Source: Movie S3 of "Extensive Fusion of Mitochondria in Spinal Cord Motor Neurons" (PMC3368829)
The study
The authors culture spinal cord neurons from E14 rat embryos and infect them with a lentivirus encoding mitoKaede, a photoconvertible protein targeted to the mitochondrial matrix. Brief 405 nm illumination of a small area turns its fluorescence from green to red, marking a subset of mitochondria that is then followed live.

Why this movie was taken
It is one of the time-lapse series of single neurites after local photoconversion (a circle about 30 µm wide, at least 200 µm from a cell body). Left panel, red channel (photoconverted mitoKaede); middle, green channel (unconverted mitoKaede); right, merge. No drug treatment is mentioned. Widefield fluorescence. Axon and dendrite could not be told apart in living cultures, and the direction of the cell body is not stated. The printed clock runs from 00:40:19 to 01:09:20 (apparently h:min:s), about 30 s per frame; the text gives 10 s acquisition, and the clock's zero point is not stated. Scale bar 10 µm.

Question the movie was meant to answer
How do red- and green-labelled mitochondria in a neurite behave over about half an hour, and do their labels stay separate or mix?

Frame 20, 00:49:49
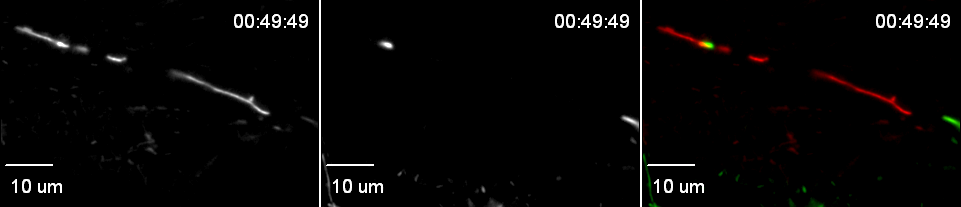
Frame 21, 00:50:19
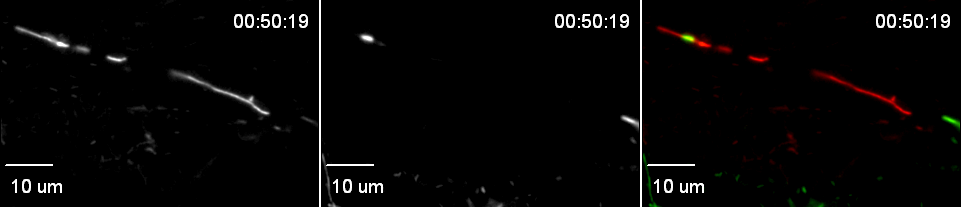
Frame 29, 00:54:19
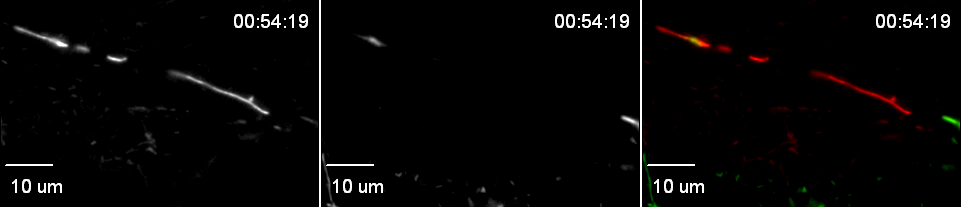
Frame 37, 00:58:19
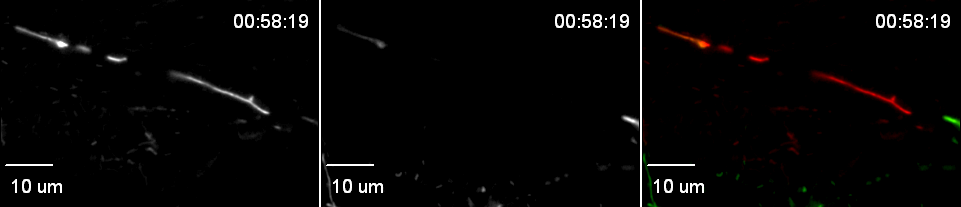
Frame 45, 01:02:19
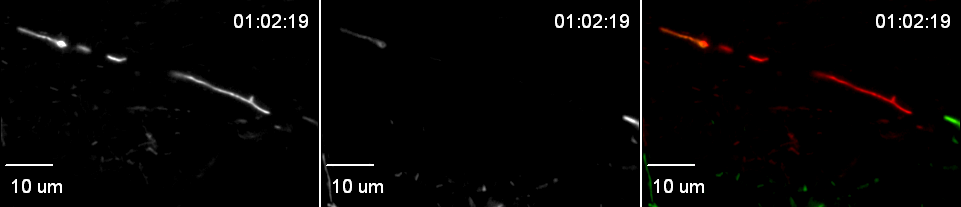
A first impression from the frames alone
Matrix mixing along one fused mitochondrion takes minutes, with a moving label front and a lasting gradient. Seen: the compact unconverted body dims and grows a tail by 00:54:19. Label covers only part of the shaft at 00:54:49, nearly reaches the outer tip at 00:55:49 and covers the whole shaft from 00:56:19. The notes' label ratios do not level until about 01:00:49. Established: a soluble matrix protein in an open tubule of about 10 µm should even out within seconds to a minute. Inference: something restricts exchange, such as a narrow fusion junction, internal crista-like constrictions, or several short mitochondria in series that fuse or open one after another. A narrow pore at the entry should give a slow but spatially flat rise, whereas a gradient inside the shaft points to resistance along the shaft itself.

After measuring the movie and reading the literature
Fused nerve-cell mitochondria mix contents over minutes
In both of two mitochondrial fusions that could be measured in nerve-cell branches, the matrix label spread along the joined organelle as a temporary gradient, over about four minutes in one and about one minute in the other; why it is slow was not tested.

The tests that would settle the cause could not be run: no raw data, half-bleaching, faster imaging or electron microscopy, and a narrow junction combined with slow shaft transport was not fitted. What can be said is that 2 of 2 measurable fusions, in two movies, show matrix label spreading as a temporary gradient inside the joined organelle.

In this movie a green mitochondrion runs along a neurite, lies on a red one, slides back to its swelling and fuses. At frame 29 red fills the green body's footprint (47 to 78 grey levels), which overlap alone does not explain. The loss of red from the shaft (to about 83%) agrees but is weaker evidence: it is about twice its pre-fusion scatter, partly recovers, and the nearest control also drifts.

The spread is slow. Late regressions show about nine hidden grey levels of green, so I corrected for them. At 54:19 the outer tip is at most about a fifth of its final ratio, while the shaft beside the body is above its final level. The profile flattens and is roughly level by 58:19, earlier than the reader's 01:00:49. The lasting gradient is mostly the hidden offset; a tip deficit of about 16% remains and is neither shown nor excluded as real. Saturation, focus flicker and no-neighbours deconvolution limit every number.

In Movie S2, on a 10 s clock, two mitochondria fuse and a gradient along 13.8 µm fades in about 60-80 s. Movie S4 has no resolved event; S5 and S6 were not opened.

Simple diffusion fits best at an apparent 0.14 µm²/s in S3 and 0.6-0.8 in S2, a fourfold difference that speaks against one fixed constant. A lone entry pore fits worse in both, but the margin in S3 is small, few barrier positions were tried, and both fits scale each position by its own late ratio. Resistance along the shaft is therefore favoured, not proven. Crista partitions, crowding, bulky tetrameric Kaede and light damage are untested guesses.

The paper names both fusions and, in the text read and Figures 3 and 4, gives no kinetics inside a fused organelle. The nearest paper opened found that photoactivated matrix GFP filled its compartment in about 2 s, and that seemingly fused mitochondria may not share a freely diffusing matrix. What is left as new is the time course after natural fusion in neurites, from two events: a modest new case of a known kind.

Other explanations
1. Narrow junction plus moderately slow shaft transport (about 27%). FOR: the fused body stays brightest for 1-2 min; S3 slower than S2; the pore fit is only slightly worse in S3. AGAINST: a pore alone gives a flat shaft, not seen at f30-33. The mixture was not fitted.
2. Several short mitochondria in series joining one by one (about 8%). FOR: uneven red shaft; S4 shows chains with steps. AGAINST: no plateaus in S3 or S2; 30 s sampling cannot rule it out.
3. Unfused green mitochondrion overlying or stretching along the red one (about 3%). AGAINST: red enters the green body at f29; late green and red share one shaft slope, r .89-.98. FOR: the red dilution is only about twice the pre-fusion sd and partly recovers.
4. Clipping, deconvolution or focus making the front (about 5%; probable for most of the lasting gradient). FOR: about 9 hidden grey levels; no-neighbours deconvolution can suppress dim signal beside a bright body. AGAINST: corrected upper bounds at f29-30 are still far below final; S2 repeats it.
5. Wrong clock (about 2%). S4 begins at 10 s steps and later runs at about 40 s per frame, although the text says 10 s. At 10 s per frame S3 would still take over a minute.

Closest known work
Nearest opened: PMC3981180 (passages read). Matrix paGFP covered its maximal area 2 s after activation, and mitochondria that look fused in the confocal microscope need not allow free diffusion of matrix paGFP. Same: restricted matrix continuity in apparently single mitochondria. Differs: not a neurite, not a natural fusion, a different reporter, no minute-long front. Left as new: the time course of label along an organelle after a natural fusion in a neurite, 2 events.
PMC3368829 (opened, source): names the same fusions; no kinetics inside the organelle.
PMC3962456 (opened; keyword search found no match): mtPAGFP in muscle.
PMC2643486 and PMC3359327 (abstracts only): crista geometry slows inner-membrane protein diffusion in simulation; fusion-fission patterns in cell lines.
Memory only, not opened: hindered solute diffusion in the matrix (2011) and kiss-and-run fusion with partial exchange (2009). Two guessed ids were not in the collection.

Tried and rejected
- Uncorrected ratios as proof of a lasting gradient: mostly a hidden offset.
- Drift and general red bleaching: under 1 px; distant controls stable.
- Green total as a conserved quantity: saturated before fusion, falls about 45% after.
- Red dilution of the shaft as strong proof: downgraded, about twice its pre-fusion sd and partly recovering.
- Single entry pore: fits worse in both events, but tested over few barrier positions.
- S2 offset: late intercepts vary from -2.7 to +9.2, so c = 3 and c = 6 were both tried, with the same pattern.
- S4 as a fusion test: no single event resolved.

